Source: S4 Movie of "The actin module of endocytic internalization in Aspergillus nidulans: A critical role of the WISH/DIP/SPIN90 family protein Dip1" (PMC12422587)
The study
The authors tag actin reporters and endocytic proteins with fluorescent proteins in the filamentous fungus Aspergillus nidulans, film living hyphae (tubular cells that grow at the tip), and test what individual endocytic proteins do using mutants.

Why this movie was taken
It is part of the comparison of F-actin reporters. Most of these are actin-binding probes (such as Lifeact); here actin itself carries GFP at its N-terminus. It is expressed from the inducible inuA promoter in a strain that also keeps an untagged actin gene (label "actin+"), because tagged actin is reported not to be fully functional. There is no mutation under test and no drug treatment. Single panel, one channel, shown in inverted grey, so darker means more GFP-actin. It is an x,y,t series (no z-stack) at 5 frames per second; the printed clock runs from 0 to 59.6 s. No scale bar is shown.

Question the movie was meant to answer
Where in the hypha does GFP-actin signal appear, in what forms, and how does it change over time?

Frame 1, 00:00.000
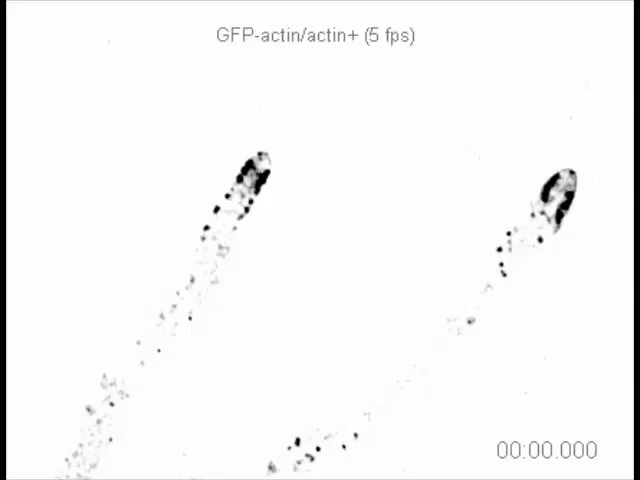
Two hyphae of *A. nidulans* are growing by exocytosis at their tips, while endocytosis just behind retrieves excess membrane and recycles polarity proteins to the apex. Actin serves both sides. In fungi generally, Arp2/3 builds branched actin patches that help pull endocytic vesicles inward, and each patch assembles and disperses within tens of seconds. Formins build cables that help myosin-V deliver secretory vesicles, including to the Spitzenkörper, the vesicle cluster at the apex. Here GFP-actin mixes with untagged actin, so the movie asks which of these structures the tagged subunit enters and how quickly they turn over.

At the start, both hyphae are strongly polarized. GFP-actin is concentrated in cortical patches along the flanks behind each tip, so crowded that they merge into two dark bands, the optical section of what is probably the subapical endocytic collar. The extreme apex carries much less signal, only a faint rim and small spots, consistent with separate zones for secretion and uptake. Behind the collar, patches thin out into single cortical puncta, with another loose group far back in the right-hand hypha. Weak, mesh-like signal lies inside the tips, but no clear long cable is visible; formin-built filaments may incorporate tagged actin poorly. One frame cannot show turnover or growth.

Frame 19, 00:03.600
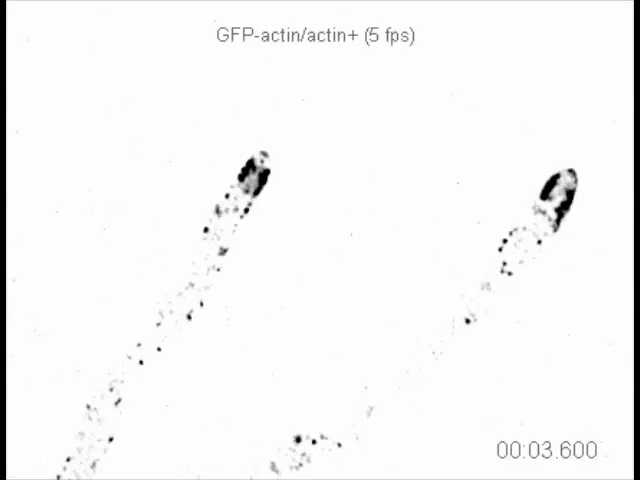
Actin patches are being built and loosened within the sparser cortex while the collar they form stays in place. In the left hypha, a strong patch on the flank just behind the collar holds for about a second, then loosens into a pale, irregular cluster slightly inside the cortex by 3 s. This is what patch disassembly would look like as a vesicle leaves the membrane, though no vesicle is labelled. Farther back, a barely visible spot builds into a compact patch over about 1–2 s, probably new Arp2/3-driven assembly. The right hypha's sparse middle region already holds a faint punctum at the start, and it strengthens into a dense one by about 2.4 s: growth of an existing patch rather than a new one. Several puncta in its distant group fade and one persists.

Most other puncta simply stay put, so patches usually outlive this interval and are out of phase. The crowded collar can therefore look steady even if its members are being replaced; here they overlap too much to follow singly. Neither apex visibly advances, as expected in 3.6 s, and still no long cable appears.

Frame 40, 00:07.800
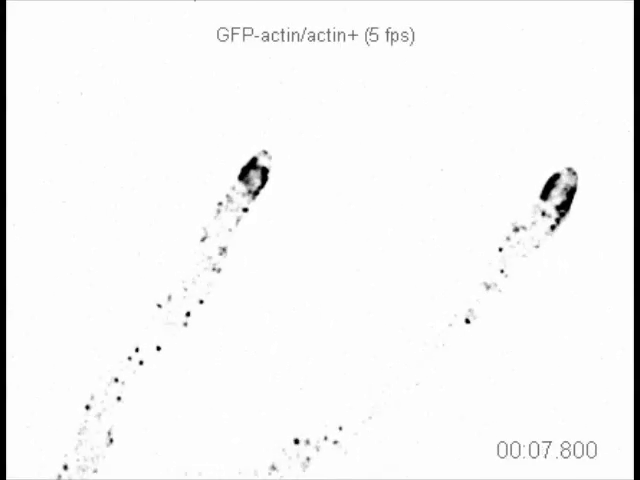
A patch in the left hypha leaves its site as a unit. A compact flank patch stays fixed to about 4.6 s, stretches rearward along the cortex and is compact again by 5.0 s about a third of a hyphal width farther from the tip, where it wavers until about 8 s. Replacement by a neighbour is possible, but the brief stretched form between the two positions favours movement, as if a patch had come free of its endocytic site, perhaps with a vesicle.

Other patches behave differently. Several puncta stay fixed and compact for the whole 4 s, as expected for patches anchored at endocytic sites. A faint spot condenses into a strong patch, another appears beside it by about 5 s, and farther back a new one is distinct by about 5.6 s, probably from local Arp2/3 nucleation. One fixed patch lengthens as a second punctum shows beside it, and the original persists.

The right hypha loses most of its arc of puncta behind the collar, while its isolated mid-region punctum persists. In one focal plane, loss can mean disassembly or movement out of focus. On the left apical shoulder, a small spot slips back into the front of the collar between about 4.6 and 5.4 s. Both apices stay lightly labelled, and cables remain undetected.

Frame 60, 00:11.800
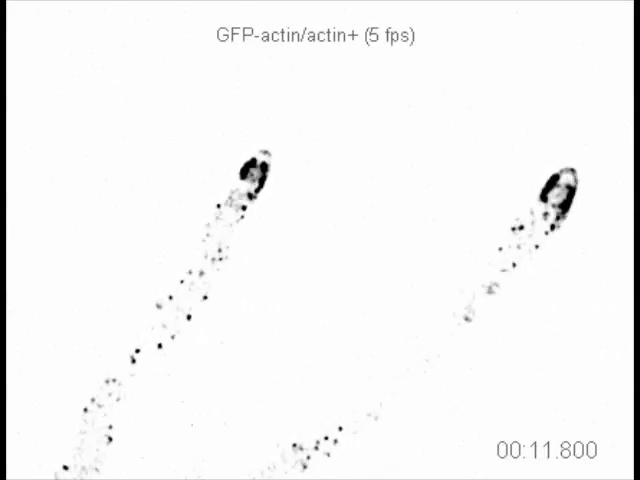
The cortex behind the collars is being restocked with new actin patches as older ones disperse. In the left hypha, two neighbouring puncta well behind the tip are still compact at 8.4 s, then become a pale, ragged cluster by 9.2 s that lingers for seconds. Network dismantling, probably by cofilin and related factors as vesicles leave, would explain this loosening and slow residue, although movement out of focus could contribute. Meanwhile, spots along one flank sharpen into a spaced row by about 11 s, while two strong puncta opposite persist throughout.

The right hypha regains compact puncta behind its collar and adds a row in its distant group from about 9.8 s. Its isolated mid-region punctum has held one position since the first frame and only now starts to dim, at about 11–12 s, so this patch has already lasted about 12 s. That is longer than the few seconds seen for faint, unsteady spots, and within the tens of seconds expected for endocytic actin patches in fungi.

Both tips have crept forward by about 5% of a hyphal width since the start, close to the limit of detection, with the apices still lightly labelled.

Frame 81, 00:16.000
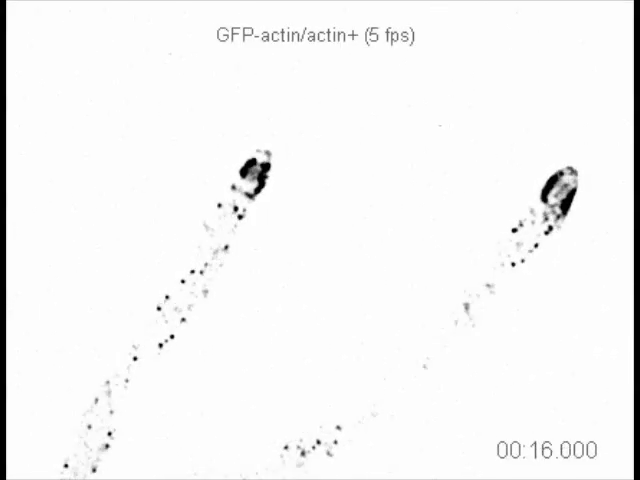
Endocytic-type actin patches are lost from one flank of the left hypha as others mature on the opposite flank, behind its collar. Of the two strong puncta that had persisted on one flank, the one nearer the tip fades at about 13.4–14 s; its partner lasts until about 15.5 s, dimming and wavering before it goes. On the opposite flank, pale signal that has been building since about 9 s is a dense patch by 14.6 s, joining a row that remains compact to 16 s. This fits independent local nucleation drawing on a shared actin pool; nothing shows that subunits pass between patches.

A flank punctum just behind the same collar dims at about 14 s and is strong again at 14.4 s. So brief a dip is more likely one patch shifting through the focal plane than loss and reassembly.

In the right hypha, the old mid-region punctum is in its last phase: it wavers, tightens once near 14.4 s and is fading by 15–16 s. Before it goes, a second spot gathers from about 12 s roughly a third of a hyphal width nearer the tip. These are neighbouring patches that overlap in time, not one site brightening and dimming.

The collars keep their subapical place. A faint axial streak inside the right tip could be a short filament bundle, but it is too weak to identify as a cable.

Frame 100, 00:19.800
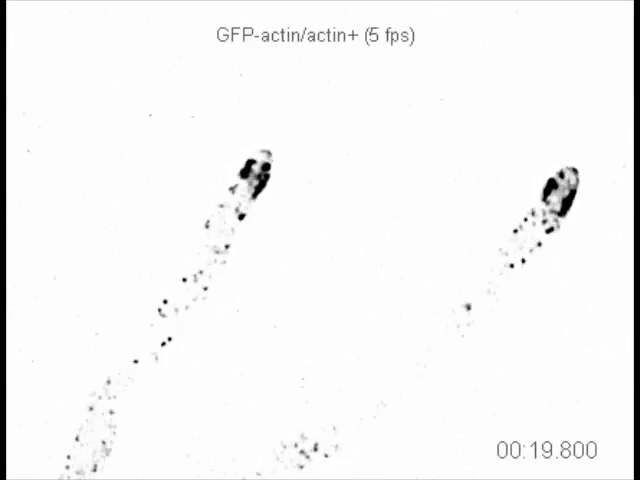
The collars themselves now show remodelling, not just the sparser cortex behind them. In the right hypha, one continuous flank band begins breaking up by about 18 s, leaving a shorter dense segment and a separate spot nearer the apex; the left collar also separates into lumps. Overlapping patches assembling and dispersing out of phase would do this, although focus may contribute. The earlier axial streak dissolves into mottled signal, weakening the case for a cable there.

In the right hypha's mid-region, the spot that arose nearer the tip at about 12 s dims near 17 s and is compact by 19.2 s, while the original site stays empty. A separate patch slowly maturing at a neighbouring site, probably by Arp2/3 assembly, explains this better than revival of the first one.

In the left hypha, two of three strong puncta behind the collar disperse by 17.2–18 s while the third persists. Farther back, the rearmost of three aligned puncta fades as its weaker neighbour strengthens, so adjacent sites run on independent clocks.

Both tips have now advanced by about a tenth of a hyphal width since the start, so the turnover accompanies slow growth.

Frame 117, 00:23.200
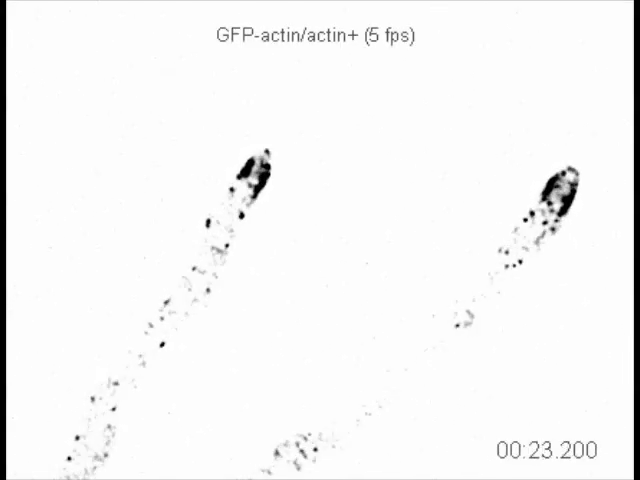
Each actin patch keeps its own schedule, and loss can be abrupt. In the left hypha, one of an adjacent pair of puncta farther back stays strong to about 21.4 s and is gone by 21.8 s, while its partner stays fixed. A faint flank spot behind the collar condenses by 21.6 s and persists, opposite a patch that stays strong throughout. Midway back, a strong punctum turns pale for a moment at 23.2 s, but it is strong just before and does not leave its site, so this is probably a brief shift in focus rather than disassembly.

Assembly here takes seconds and loss a fraction of a second. Arp2/3 assembly followed by severing, probably by cofilin, could give that order, but a patch that detaches and leaves the focal plane would vanish just as suddenly. Pale wisps remain inside the cortex, perhaps network remnants or short filaments. A short streak crosses the left collar's interior near 21.6–22 s, too brief to call a cable.

In the right hypha, the mid-region punctum shifts slightly rearward and loosens after 20.4 s. Puncta at neighbouring positions then coexist near 22.4 s, and only the rearmost remains at 23.2 s, which favours a cluster of nearby but distinct sites. Its broken collar band looks more continuous again, so the gap was temporary. Tip advance since the start is now roughly a tenth of a hyphal width in both hyphae.

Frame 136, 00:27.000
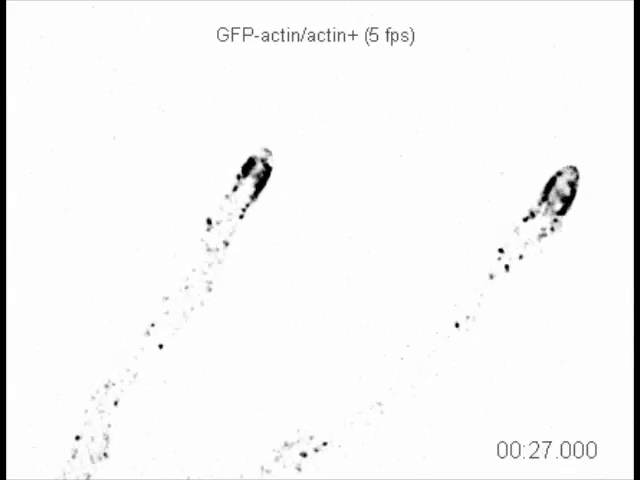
A patch in the right hypha comes loose and travels while others assemble around it. Behind the collar, three aligned puncta give way to one dominant patch at 23.8 s; from about 25.4 s it shifts toward the tip and slightly inward, losing intensity as it goes. Movement after a long fixed phase suggests a patch released from its endocytic site, possibly still on a vesicle. Meanwhile faint neighbouring spots condense from about 25.8 s, leaving several strong puncta by 27 s, one of them farther from the tip. Local Arp2/3 nucleation at endocytic sites probably explains this.

The mid-region punctum stays compact and fixed for the full 3.8 s while the haze beside it thins to pale fragments. It behaves like an anchored patch, and the haze may be the residue of its dispersed neighbours.

In the left hypha, one rear punctum persists throughout. The strong one midway back, in place since about 16 s, is intact at 26.0 s and gone 0.2 s later, a life of about 10 s. Such sudden loss is easier to explain by the patch leaving the focal plane than by gradual dismantling. The long-lived flank patch behind the collar shrinks late in the interval, as smaller puncta line that flank. The tips keep creeping forward, and no clear cable appears.

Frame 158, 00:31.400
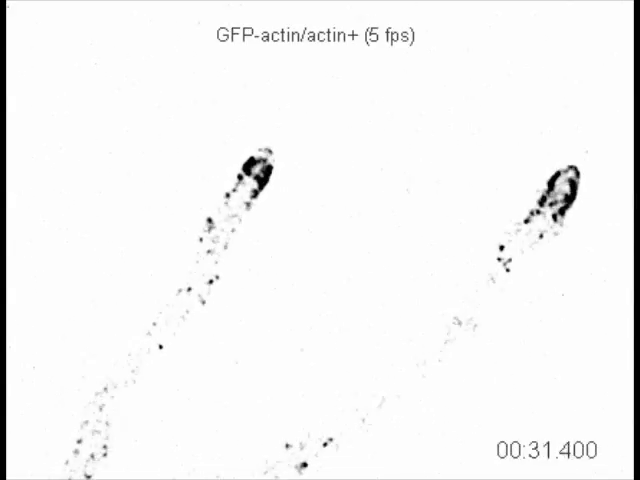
The right hypha's isolated mid-region patch now vanishes, giving the clearest single lifetime so far. It gained strength at about 21.6 s, has been compact and fixed since, is still intact at 30.6 s and is gone at 30.8 s, leaving only pale, scattered haze: about 9 s in all. In fission yeast, actin subunits stay in endocytic patches for 1–2 s (PMC6977972), so disappearance within 0.2 s is faster than normal exchange would give. Whole-network severing is possible, but detachment and inward movement out of focus is at least as likely, especially as the focal plane probably grazes the hypha's surface here.

Closer to the tip, the patch that had been drifting forward goes on toward the collar and fades by about 29 s, having covered roughly 0.4 of a hyphal width. The group behind it holds its places, and one punctum resolves into two small puncta by about 30.6 s, through fragmentation or assembly of an adjacent patch.

In the left hypha, one rear punctum outlasts the whole interval, while its neighbour peaks near 29.2 s and weakens. New puncta appear between it and the collar by about 30 s. One collar band shortens and becomes lumpy. Both collars stay subapical behind tips that have advanced about a sixth of a hyphal width since the start, and no clear cable appears.

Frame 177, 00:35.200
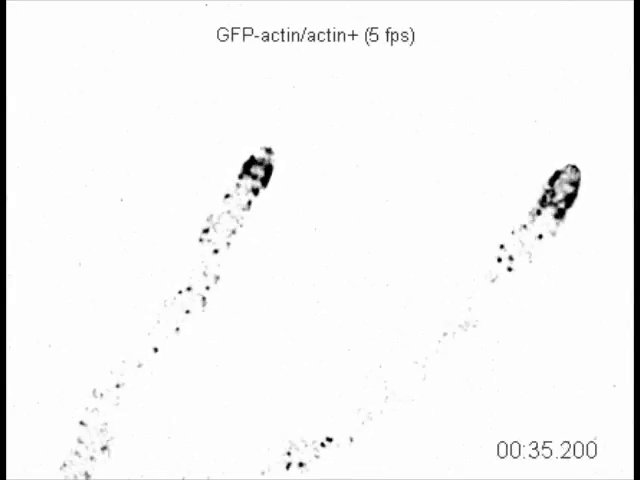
Neighbouring endocytic-type patches again fall out of step, and one old patch begins to move. The left hypha's long-lived rear punctum stays bright but slips slowly away from the tip from about 33 s, covering roughly a fifth of a hyphal width by 35.2 s, while a faint separate spot comes up farther back. Continuous brightness along the way means the punctum slides rather than being replaced. Motion late in its life fits a patch freed from the membrane, with or without a vesicle.

Two adjacent flank puncta midway back stay compact to 32.6 s, then flicker and waver; one keeps returning at almost the same place to the end, so it is unsteady rather than newly assembled each time. Across the hypha, a faint pair strengthens by about 33 s and persists, while closer to the tip a weak spot condenses by 32.6 s and remains. These are probably Arp2/3-built.

In the right hypha, four puncta behind the collar are distinct by 32.0 s and hold position, consistent with patches anchored at separate sites. The mid-region keeps only haze, so loss there is not followed by prompt assembly this time. The collars grow lumpier but stay subapical as both tips creep forward, and no clear cable appears.

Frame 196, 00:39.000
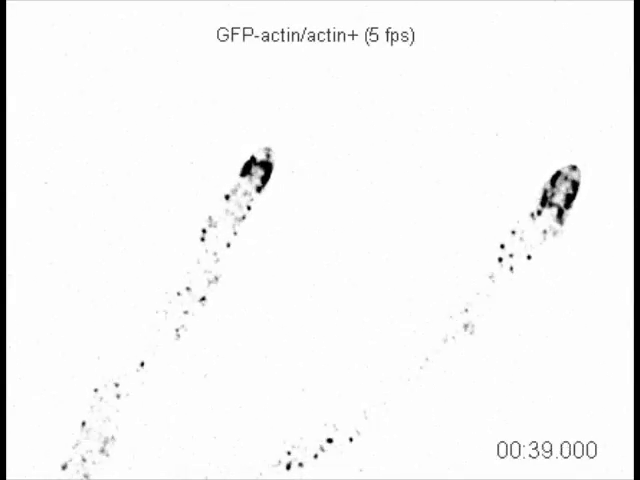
The left hypha's rear patch ends its slide and is lost, while an independent patch matures farther back. The old punctum, about a fifth of a hyphal width from where it had sat, is intact at 36.0 s and gone at 36.2 s, leaving pale wisps. The separate faint spot, more than half a hyphal width farther from the tip and already present at about 34.8 s, strengthens from about 36.6 s into a compact patch by 39 s. Assembly over seconds, a fixed phase, then movement and sudden loss is a sequence expected of an endocytic patch, with Arp2/3 building the network and either rapid severing or departure from the focal plane ending the signal.

Closer to the tip, one flank punctum fades between 36.4 and 37.8 s as a neighbour persists. Across the hypha, a weak partner strengthens beside a strong patch, and both hold to 39 s. Farther back, a ragged smear condenses by 35.8 s and then stays fixed.

In the right hypha, a single punctum appears apart from the group behind the collar, one group member weakens, and the distant patches form a row. The mid-region gathers only haze. Both collars become smoother, denser bands, so their lumpiness was transient. Both tips have advanced by almost a fifth of a hyphal width since the start, and no clear cable appears.

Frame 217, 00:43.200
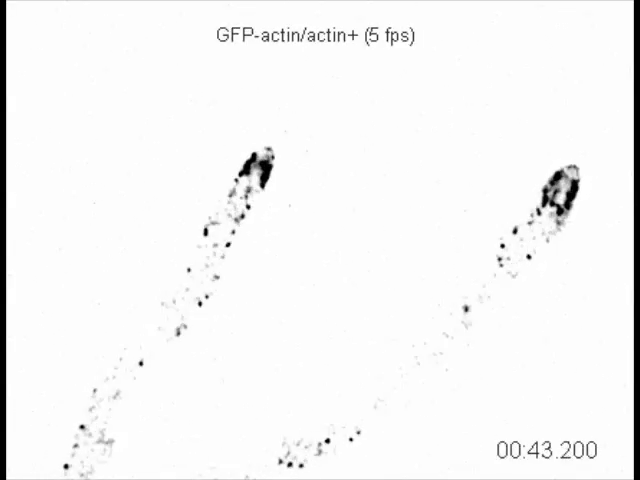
A patch assembles again in the right hypha's mid-region, about 8 s after the last one there vanished. Loose haze gives way to a punctum by 39.2 s; it then holds one place, apart from a brief dimming at 41.8 s. It lies within about a tenth of a hyphal width of the patch seen there at 12–22 s, but well away from the one lost at 30.6 s. This cortex therefore stays competent for assembly, and near-reuse of a position is possible, though a single plane cannot prove the same site. Nearer the tip, one group member strengthens as two others shrink or vanish.

In the left hypha, the newer rear patch stays fixed throughout. A faint smear midway back condenses by about 40.2 s and then fluctuates and wanders slightly without disappearing. On the opposite flank, one of two adjacent puncta disappears by about 42.4 s while its partner stays dense, and a weak spot farther back becomes distinct. Unsteady and anchored patches thus coexist in one stretch of cortex, the unsteady ones perhaps no longer held at the membrane.

A thin, curved streak at 41.8 s is gone by 42.4 s, too brief to call a cable. Both collars stay subapical behind slowly advancing tips.

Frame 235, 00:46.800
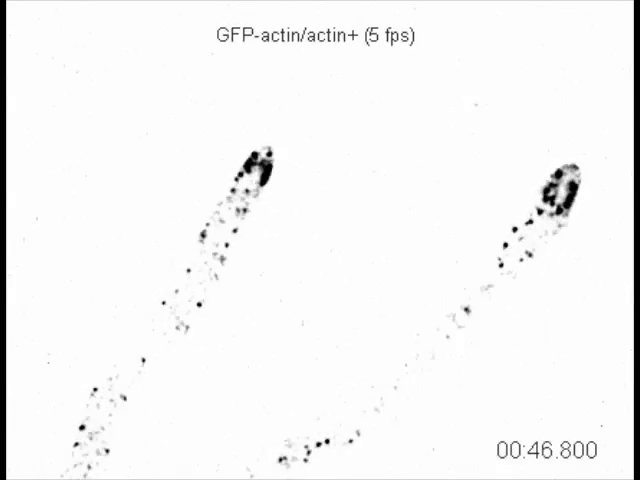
Actin assembly is reaching toward the left apex: a short streak, then a discrete punctum, takes shape on the shoulder of the tip, ahead of the collar band, by 45.0 s and holds to 46.8 s. The low-actin zone is therefore not strictly patch-free, although the apical dome stays weakly labelled while the tip creeps forward, by now over a fifth of a hyphal width since the start.

Behind this collar, a long-lived flank patch swells and, from about 46.0 s, stretches rearward along the cortex, as if beginning to leave its site. On the opposite flank, a patch builds from about 44 s and is dense by 45.6 s; it looks pale at 46.8 s only for an instant and is still in place. Farther back, the rear patch anchored since about 37 s begins to shift toward the tip at about 46.6 s. Release from the membrane after a fixed phase would explain both movements, and their opposite directions argue against drift of the whole hypha. A far-rear punctum vanishes between 44.4 and 45.0 s.

In the right hypha, a second mid-region spot appears at 43.8 s and disperses by about 46 s beside the first, which then loosens. This again favours several neighbouring assembly sites. Flank puncta there extend forward toward the collar as one on the opposite flank fragments. No clear cable appears.

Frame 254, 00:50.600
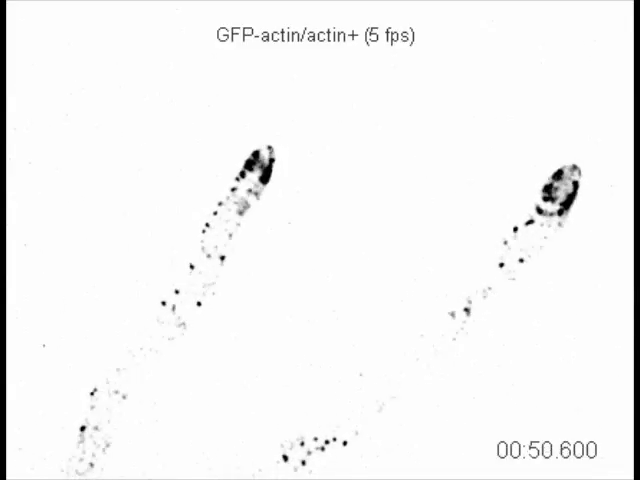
Two long-fixed actin patches in the left hypha now travel before they are lost, one in each direction. The flank patch behind the collar moves rearward about half a hyphal width by 47.8 s, then breaks up into a pale smudge that soon disperses. Farther back, an isolated punctum moves about half a width toward the tip between 46.6 and 49.2 s, dimming briefly on the way, and is gone at 49.4 s. Intermediate positions are seen at each step, so this is movement rather than replacement. A fixed phase followed by departure matches a patch released from the membrane, probably with a vesicle, although none is labelled; opposite directions rule out simple drift.

Meanwhile compact puncta condense into a spaced row between the departing flank patch's site and the collar, probably new Arp2/3 assembly. Opposite, a dense patch stays anchored from before 47 s to 50.6 s, as two neighbours nearer the tip slip forward and fade. Farther back, one strong patch stays anchored throughout.

In the right hypha, patches link into an arc at the collar's rear by 48.8 s, and its paler interior fills with diffuse signal, perhaps from patches just outside focus. Its mid-region patch holds, with a weaker spot rising alongside. The left tip has advanced about a quarter of a hyphal width since the start; no clear cable appears.

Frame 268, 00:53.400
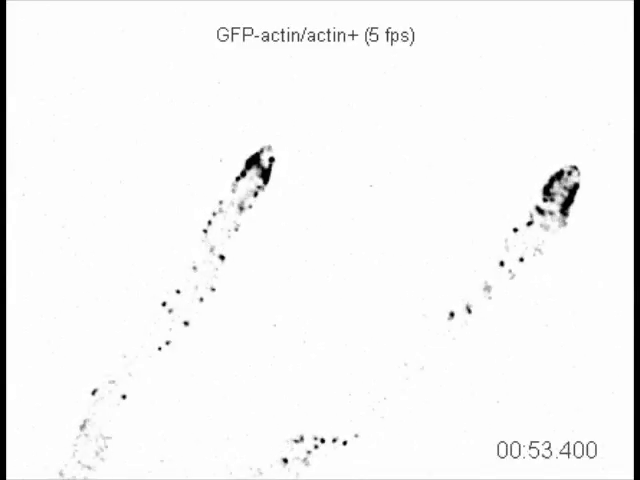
Patch assembly is now bringing the right hypha's mid-region sites on together. The weaker of the two neighbouring spots loosens, then condenses from 52.0 s and is compact by 53.4 s. Its partner, in place since about 39 s, frays by 51.6 s but tightens again at the end, while a third patch of haze thickens slightly nearer the tip. This strengthens the reading of a cluster of separate sites, probably each nucleated locally by Arp2/3. Behind the collar, one of four puncta is lost abruptly at about 51.5 s and the other three stay anchored; the arc at the collar's rear becomes ragged by 53.4 s.

In the left hypha, a flank patch fixed midway back since about 41 s shifts toward the tip as it dims after 50.4 s and is gone by about 53–54 s, another departure late in life. The strong far-rear patch fades over about 1 s to a smudge at 53.4 s, as a spot on the opposite flank becomes compact. Midway back, loose signal condenses by about 52.6 s, and a pair appears farther behind.

On the apical shoulder, the first punctum has smeared back along the flank by about 50–51 s. By 52.4 s a punctum again stands just ahead of the collar, slightly farther from the apex, so it is either a second patch or the first one left behind as the tip advances. No clear cable appears.

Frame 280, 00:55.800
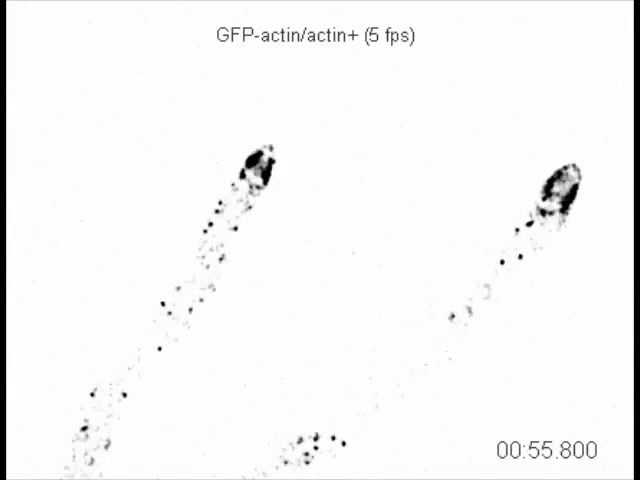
The right hypha's mid-region patches loosen after tightening together, but they do not disassemble in step. The older one frays by 53.8 s and stays pale apart from a brief recovery near 55 s, so after some 14 s it is near its end. The younger one thins for an instant at 54.2 s, is compact again by 54.4–55.6 s, and has only started to loosen at 55.8 s. Their shared compact phase was probably chance overlap of separate lives. Closer to the tip, two puncta stay anchored throughout.

In the left hypha, a row along one flank sharpens by about 54–55 s and persists. On the opposite flank, a patch anchored since about 45 s looks slightly loose at 55.8 s but holds its place, so brief loosening need not mean loss. Farther back, another long-fixed patch shifts toward the tip and flickers as it fades, while one of a close pair vanishes within 0.4 s as its partner holds. Abrupt losses fit severing of whole branched networks or exit from focus. At the far rear, the faded patch is strong again at its old position by about 54 s, so its dimming was temporary.

The apical-shoulder punctum stands out to about 55 s and is then being joined by the collar band, which keeps pace with the advancing tip. No clear cable appears.

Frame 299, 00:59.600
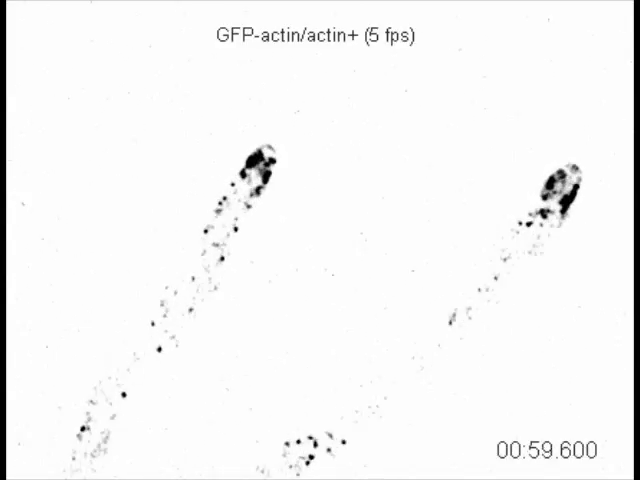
Patches keep turning over to the end of the movie, while the collars they build move forward with the tips. In the left hypha, the spaced flank row mostly survives: one member fades after 57.6 s, while its neighbours hold or recover. Across from it, two anchored puncta persist. Midway back, three puncta are compact at 57.0 s; one shifts slightly rearward and fades by about 58.2 s, and its neighbours fade around the same time. A far-rear patch outlasts the interval.

In the right hypha, the puncta behind the collar are lost separately: one thins and wavers from about 56 s and is gone after 58 s, another flickers from 56.6 s and is gone at 58.8 s, and a third slides slightly toward the tip after 57 s and weakens at the end. Patches crowd nearer the collar, and the mid-region tightens only briefly at 57.0 s.

GFP-actin thus mainly reports cortical, probably Arp2/3-built, endocytic patches that assemble over seconds, stay fixed for many seconds and often move before they disappear. Short streaks appear but no clear cable, which may reflect poor incorporation into formin filaments rather than absence of cables. Over the whole movie, both tips advance steadily, by nearly 0.3 of a hyphal width on the left and about a quarter on the right, so these patches work in growing cells.

